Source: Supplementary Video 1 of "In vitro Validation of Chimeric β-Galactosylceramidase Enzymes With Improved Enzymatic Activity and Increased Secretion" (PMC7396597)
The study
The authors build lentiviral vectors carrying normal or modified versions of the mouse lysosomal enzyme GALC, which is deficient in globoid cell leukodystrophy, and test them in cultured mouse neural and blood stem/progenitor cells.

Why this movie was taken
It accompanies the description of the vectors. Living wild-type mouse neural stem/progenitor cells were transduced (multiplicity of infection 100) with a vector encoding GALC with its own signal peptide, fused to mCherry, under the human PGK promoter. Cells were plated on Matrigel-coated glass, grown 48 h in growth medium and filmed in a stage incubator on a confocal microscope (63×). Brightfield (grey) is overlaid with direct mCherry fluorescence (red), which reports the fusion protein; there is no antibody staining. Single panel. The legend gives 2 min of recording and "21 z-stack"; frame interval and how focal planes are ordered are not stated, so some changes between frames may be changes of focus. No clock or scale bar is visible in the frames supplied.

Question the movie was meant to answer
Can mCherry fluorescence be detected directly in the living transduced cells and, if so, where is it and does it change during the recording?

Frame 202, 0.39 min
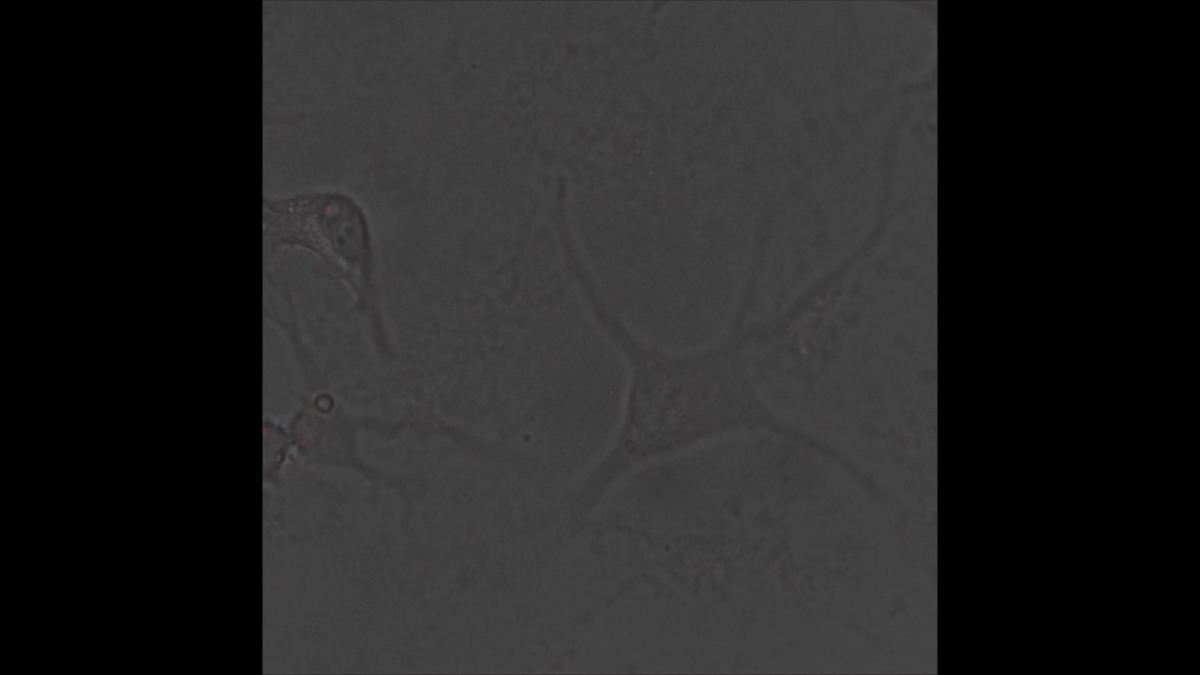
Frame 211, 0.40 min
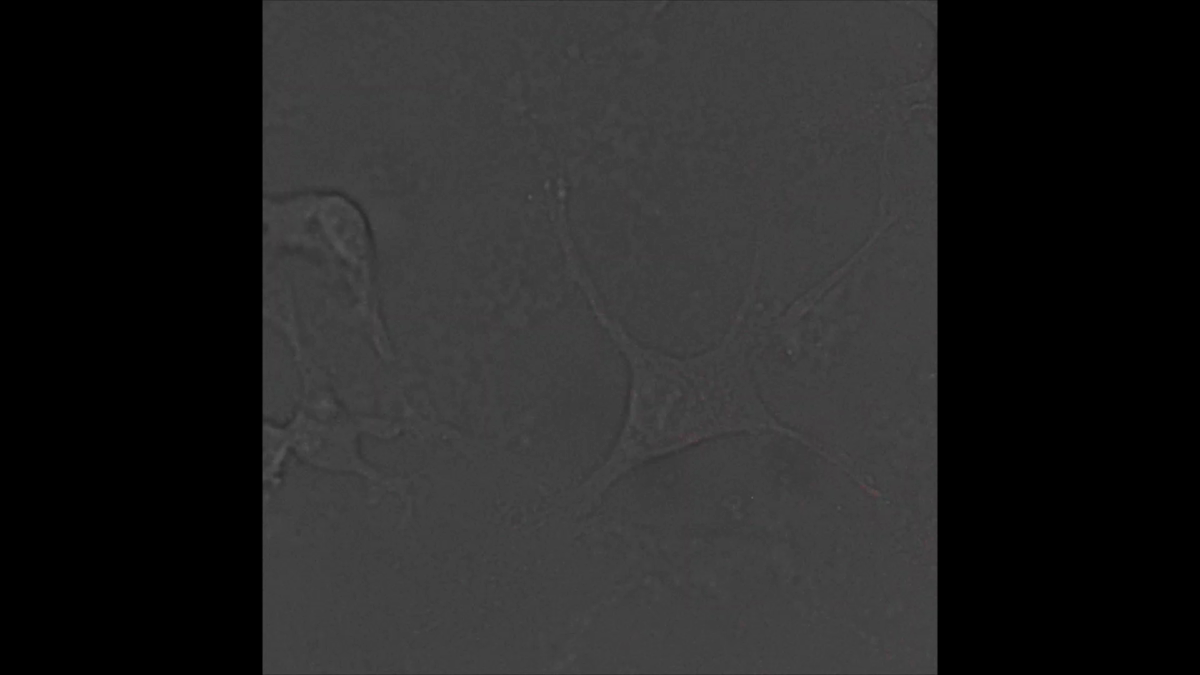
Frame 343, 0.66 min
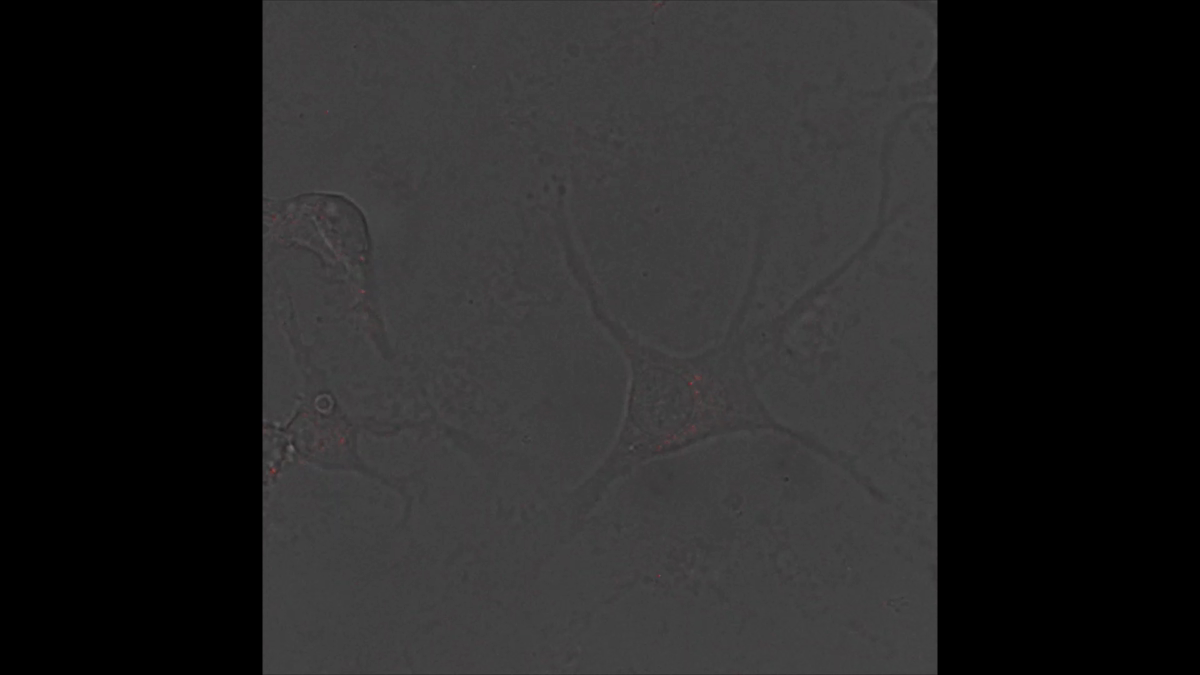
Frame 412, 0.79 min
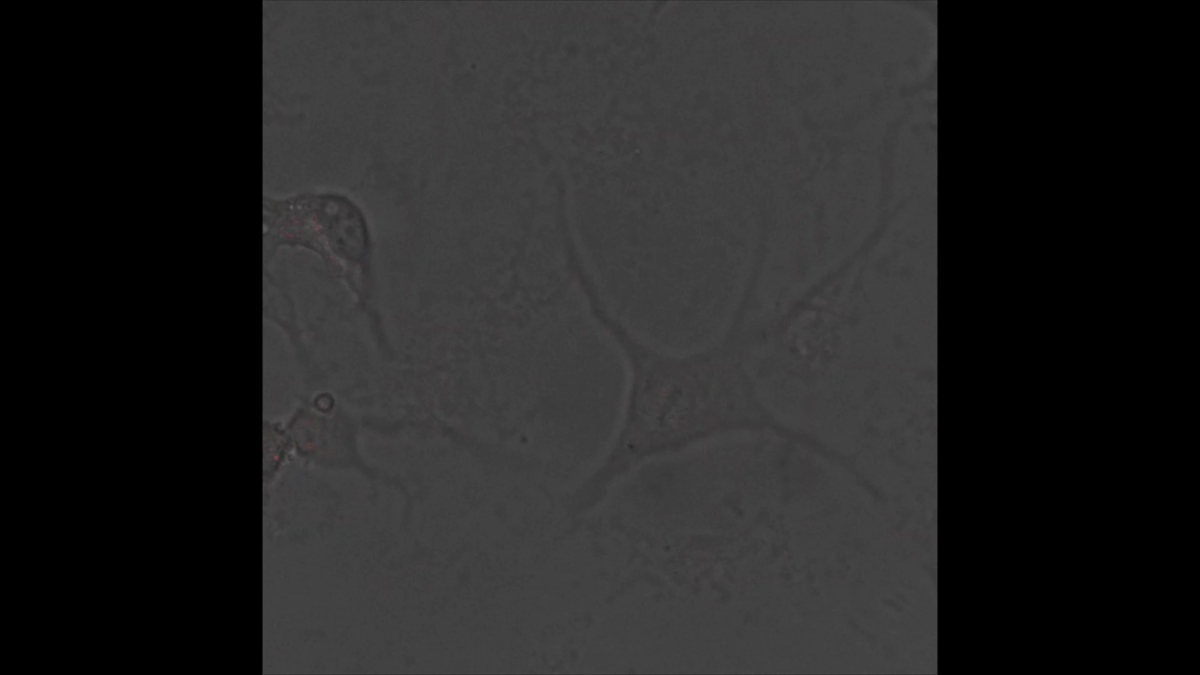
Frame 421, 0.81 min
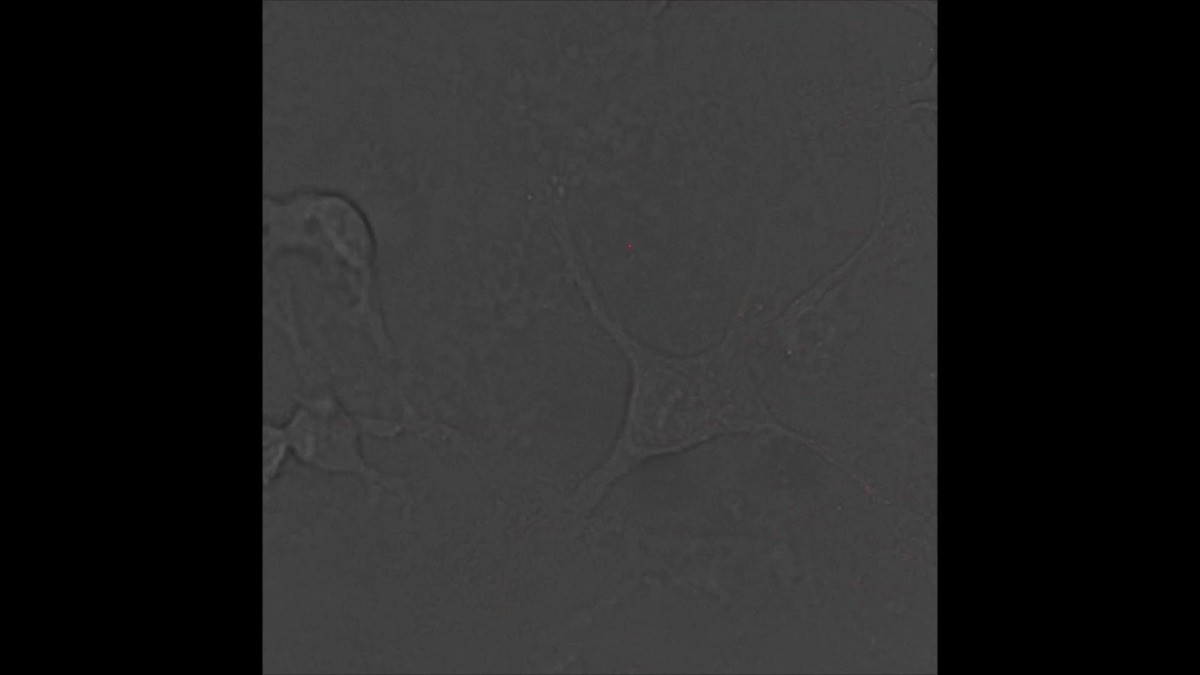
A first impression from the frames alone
A GALC-mCherry vesicle leaves the cell body against the direction that focus would predict. Seen: in the second pass one bright punctum steps outward from the upper nuclear rim into the upper-left process over successive planes, about half a nuclear width, while a neighbour fades in place. Around 0.57 min several puncta line the base of this process. Seen in other passes: signal in this branch fades first at its outer end, so the branch probably slopes up into the body. A climbing focus should then shift apparent signal inward, not outward. Inference: this is real outward transport of an endolysosome or secretory carrier, probably kinesin-driven. It is the only run caught directly, so the true frequency is unknown.

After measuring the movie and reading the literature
One enzyme-tagged speck moves toward a cell branch
In one of five focal sweeps of one living neural progenitor cell, a single red speck carrying the lysosomal enzyme tag very probably moved about 4.7 micrometres from beside the nucleus toward a branch, as lysosomes are already known to do.

The decisive tests, refilming one plane and reading the stack's z order and time stamps, cannot be run on this file. What follows is one event: one punctum, one of five passes, one cell.

The movie is five focal sweeps of 21 planes, so height and time advance together. Apparent movement must first survive the objection that it is a row of still objects met by rising focus.

In the second sweep a punctum at the upper nuclear rim is found in six successive planes at steadily more outward positions, about 33 pixels in all, roughly 4.7 um by the figure's scale bar, and about 0.8 um/s if two minutes is real time. A neighbour stays within two pixels while it fades, and there is no drift.

The reader argued that the branch slopes up into the body, so focus would shift signal inward. Farther out this is true. Where the run happens it is not: puncta in other sweeps show the route rising outward from the rim before it descends. Focus alone could produce an outward shift here, so that argument fails.

Another test supports motion. Still puncta usually stay lit for several planes. The run's four outer sites keep only 3-8% of their peak two planes away, against a median of 35% in 209 other maxima, of which seven are as brief. Static chains simulated from measured profiles light as few sites at once in 0.6% of draws. Shuffling planes between sweeps never reproduced the run with the brief-lighting criterion in four of five linker settings.

Some measurements count against it. The tightest linker loses the run, a loose one without the brief-lighting criterion gives P = 0.017, and puncta lie within eight pixels of these sites in other sweeps. One-plane-thick spots also occur elsewhere, 37 of 249.

So motion of one punctum is very likely rather than proven. Outward direction further depends on planes being played in acquisition order. An endolysosome or secretory carrier, microtubules and kinesin are untested; mCherry overlaps LAMP1 in fixed differentiated progeny, but the tag can be released from a lysosomal fusion protein (PMC3931630, abstract).

The paper uses the movie to show that mCherry is visible live. Its Figure 1, searched text and supplement describe no motion. Lysosome transport in both directions is well established and filmed over thousands of events in neurons, including enzyme-active lysosomes in immature neurons. Only the GALC fusion and the progenitor cell are new here, from a single event, so interest is modest.

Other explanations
1. Row of still puncta or sloping tubule shown by climbing focus (about 9%). FOR: the path rises outward locally; some spots are one plane thick. AGAINST: brief lighting at four of four outer sites, simulation P = 0.006, exact sites mostly dim 24 s before and after.
2. Chance linking of unrelated brief spots (about 3%). FOR: looser linker without the brief-lighting criterion gives P = 0.017, and the tightest loses the run. AGAINST: 0 of 120 shuffled stacks in four of five settings.
3. Real motion but inward, if planes were exported in reverse of acquisition (about 10%). Cannot be excluded from the file; the pass 1 spot at the origin mildly favours outward.
4. Drift, bleaching, compression, whole-process movement: not supported; drift <=0.1 px, still neighbour in the same frames, red signal recovers in every pass.

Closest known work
Nearest opened: PMC10576257 (passages): LAMP1-GFP and LysoBrite vesicles filmed in human iPSC-neuron axons, bidirectional, thousands of events. Same kind of motion; differs in marker, cell type and sample size.
PMC13734103 (opened in passages; preprint, later than this movie): KIF1A drives lysosomal vesicles, including cathepsin D-active ones, into dendrites and axons of immature neurons. Same: enzyme-containing lysosomes leave the soma; differs in enzyme, probe, cell type.
PMC9452499 (opened): commentary on ARL8; kinesin-1/-3 outward and dynein inward lysosome transport. No GALC or progenitors.
PMC3931630 (abstract only): full-length mCherry was released from the lysosomal NPC2 chimera, so red may not be intact GALC.
PMC6927751 (abstract only): kinesin-1-dependent outward late endosome/lysosome transport in HeLa cells, linked to axon growth in mouse cortical neurons.
Left as new: only that one GALC-mCherry punctum in a mouse neural progenitor does this. My searches (openly licensed titles and abstracts) found no such film.

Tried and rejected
Slope argument as proof of motion: fails, the path rises outward locally. Short runs of 4 planes: no better than chance. Tightest linker (steps 4-9 px): run not recovered. Possible second, inward run (615,333), (617,334), (621,337), planes 6-8: three points, about 7 px, not claimed. Linking the mover to puncta of later passes, or to the brighter cluster near (586,297) in pass 3: identity across 24 s gaps cannot be established. Earlier statement that the sites are dark in all other passes was too strong and is narrowed.

